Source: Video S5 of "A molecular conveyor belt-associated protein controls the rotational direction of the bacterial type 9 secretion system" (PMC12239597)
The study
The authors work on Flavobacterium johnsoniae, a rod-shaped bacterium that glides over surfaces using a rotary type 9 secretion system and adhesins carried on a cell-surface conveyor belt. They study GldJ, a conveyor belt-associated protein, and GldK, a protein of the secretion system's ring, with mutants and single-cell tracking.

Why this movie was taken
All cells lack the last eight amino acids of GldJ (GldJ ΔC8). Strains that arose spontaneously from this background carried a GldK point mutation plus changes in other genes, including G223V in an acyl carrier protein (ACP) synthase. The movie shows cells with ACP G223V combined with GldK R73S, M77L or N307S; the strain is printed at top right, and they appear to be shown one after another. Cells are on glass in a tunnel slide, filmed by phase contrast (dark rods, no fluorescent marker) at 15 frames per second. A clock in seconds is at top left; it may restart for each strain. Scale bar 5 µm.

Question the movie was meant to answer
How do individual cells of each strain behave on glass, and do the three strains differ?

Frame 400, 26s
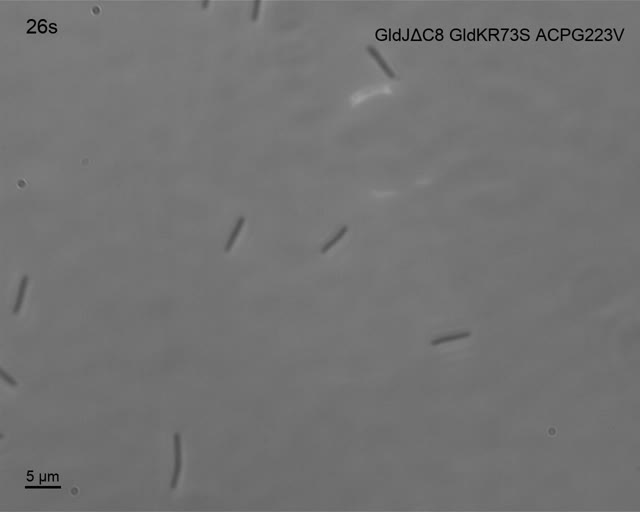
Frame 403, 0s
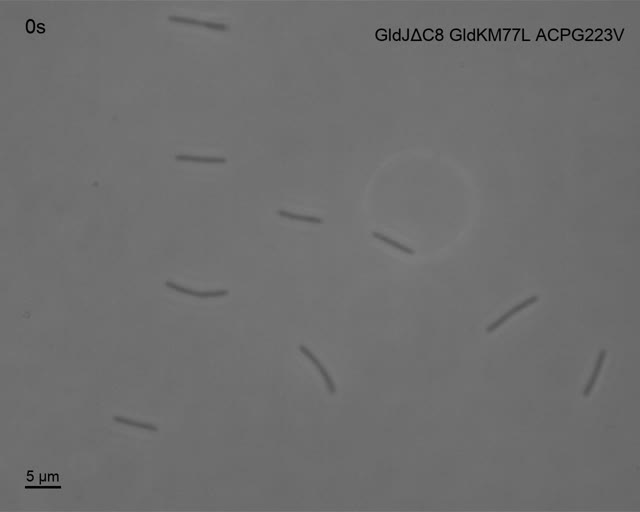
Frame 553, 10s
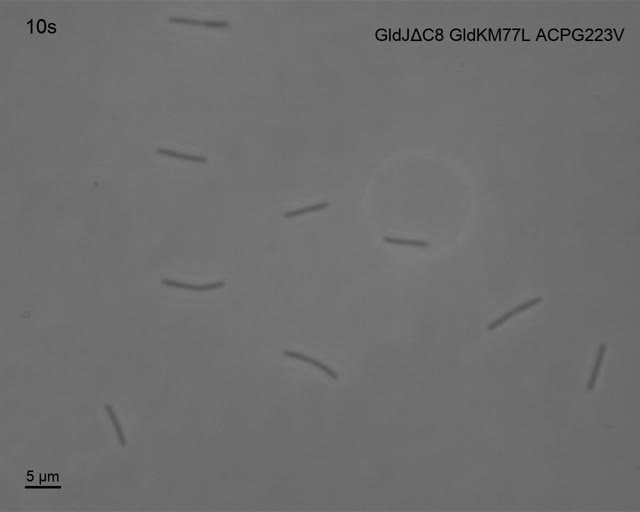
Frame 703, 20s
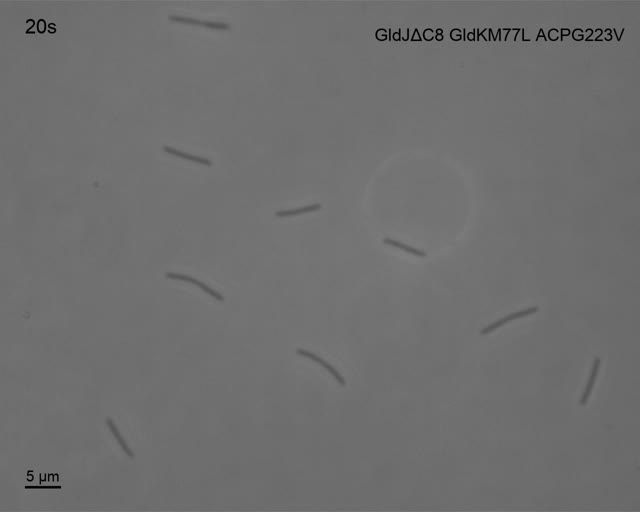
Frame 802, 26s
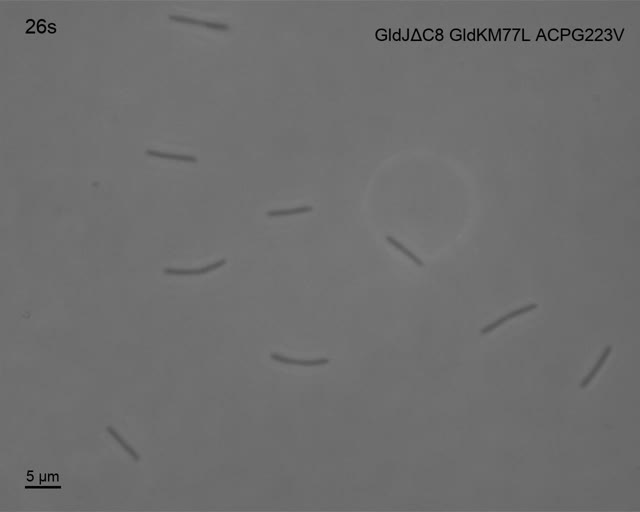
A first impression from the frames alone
M77L excursions look bounded around fixed centres, suggesting an elastic tether rather than frequent direction switching alone. Seen: cells shuttle 2-4 µm at up to about 2 µm/s, yet over 26 s they stay within a few micrometres of their starting points and keep returning. Inference: independent reversals of variable runs this long, repeated many times, should let the spread keep growing, probably beyond what is seen. A plateau would point to a restoring force or a persistent anchor, for example a stretchable adhesin or polymer tether, with the motor pulling against it. The notes consider unstable grip and switching but not a leash. M77L might then differ in detachment rather than in drive or direction.

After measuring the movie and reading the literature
Mutant gliders stay local, without an elastic leash
In this clip all eight mobile cells of one gliding mutant shuttled within less than a cell length over 27 seconds, but they did not slow down as they moved away, so an elastic tether is not supported, and frequent short reversals explain most of the pattern.

The decisive experiments, longer recordings and SprB tracking or removal in M77L, cannot be done on these files, and the one direct test of the leash came out against it.

In the M77L+ACP clip eight of nine cells shuttle along their long axis. Each covers 12-20 µm of path but spans only 2.9-6.4 µm, below one cell length in 8 of 8. In the same movie three N307S cells span 12-16 µm. The first reader saw something real.

Staying local need not mean being held: a cell that reverses often also spreads slowly. I compared each cell with surrogates redrawing its own runs in random order. No cell of the eight was individually more confined than its surrogates, and pooled range was unremarkable (4.20 against 4.85 µm, fraction 0.08). Pooled mean squared displacement, however, rose only from 1.54 to 2.18 µm² between 3 and 10 s where surrogates reached 4.16 (fraction 0.013; ratio 0.003), and long runs tended to be followed by long returns. These are uncorrected, fade when only turns above 0.6 µm count, and at 13 s displacement was rising again. Mean positions moved 0.4-2.8 µm between halves. So there is a modest return bias in one clip, not fixed centres.

In movies S3, S6 and S8, 11 of 12 M77L cells also stayed within a cell length, but the return bias was not established. R73S (16) and N307S (17) showed none. Locality is not exclusive to M77L; several R73S, N307S and GldK-unmutated cells share it.

A leash predicts slow outward, fast homeward motion. Speeds were 0.66 and 0.70 µm/s; a simulated leash gave 0.33 and 0.86. Softer springs were not simulated.

Sliding over one glass point was also tested. Five of eight cells gave slopes of 0.60-0.95 against 1 expected, three did not, and only one was fitted well. Similar values occur in other strains.

Frequent short reversal is the simplest account (about 45%). Limited belt travel is next (30%): it reproduces the pooled numbers, though I chose its width knowing them. Against it, the paper's 4.9 µm farthest displacement in roughly 100 s tracks is about double my 26 s values, as free spreading would give. Neither cause is seen in the movie.

The source paper, the nearest work, plots compact tracks for this strain (Fig S3), describes oscillatory motion and shows confined SprB in the parent (Fig 3B). What remains new is a small, unsettled statistical refinement.

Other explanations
1. Limited travel of belt or adhesin, no spring (about 30%). For: the pooled S5 statistics; a simulated walker turning at soft limits of 3.6 µm gave MSD10 2.17, ratio 1.58, run correlation +0.10, against 2.18, 1.42, +0.15, but the width was chosen with the data in view; source Fig 3B shows SprB confined to about 2 µm in the parent ΔC8. Against: 0 of 8 cells alone; not established in 12 other cells; centres shift; MSD rises again at 13 s; the 100 s displacement is larger. SprB in M77L is not shown in the source.
2. Lasting rigid foothold on the glass (about 15%). For: sideways motion follows rotation times axial distance (slope 1 expected; synthetic anchors 0.97-1.05) with slopes 0.95, 0.75, 0.93, 0.60, 0.62 in 5 of 8 cells, p<0.05 against time-shifted data. Against: the other three give 0.27, -0.18, -0.36; weighted mean 0.58 +- 0.07, below 1; the fit leaves 46-91% of sideways motion unexplained in 7 of 8 cells, a good fit (8%) in 1 of 8; 5 s windows disagree with the whole-track slope in several cells (0.75 to 0.32, 0.60 to -0.58). Comparable slopes occur in R73S and N307S.
3. Elastic leash, as proposed (about 7%). For: return bias in S5. Against: no outward slowing, a signature found in 40 of 40 simulations at one chosen stiffness; shifting centres. A softer spring was not simulated and is not excluded.
4. Drift or tracking artefact, or other (about 3%): stuck neighbours are stable to 0.2-0.3 µm, length s.d. about 0.5 px.

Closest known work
PMC12239597 (source; opened) is the nearest: same strain, same local back-and-forth, plotted as trajectories and farthest displacement. Left as new: only a test against random reversal (return bias in one clip, 8 cells, not established in 12 others) and the absence of speed dependence on position.
PMC8986121 (opened, keyword passages): nigericin-treated cells "jiggle around the same location"; different cause, no confinement test in those passages.
PMC9870892 (opened, keyword passages): helical track and belt alternatives, anti-SprB tethering; no bounded shuttling in those passages.
PMC13104615 (review, search hit only; not opened).
Five searches returned; a sixth, on GldJ truncation, was refused at the call limit.

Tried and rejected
Range against surrogates: not significant pooled or per cell. Outward/inward speed: no asymmetry, against the leash. Least-squares glass pivot: poorly determined because cells turn only 30-60 degrees, replaced by the slope test with synthetic-anchor control, itself mixed. Foothold as a special feature of M77L: rejected, other strains show it. Calibration: on simulated free walkers the MSD10/3 test was falsely positive in 4% and run correlation in 8% of 25 runs; on bounded walkers 88% and 64% were detected. Two S6 N307S cells with apparent jumps above 7 µm/s (probable identity swaps, not inspected) were excluded. Checks gave no output and were redone in checks. Movie S4 not analysed; no calls remain.

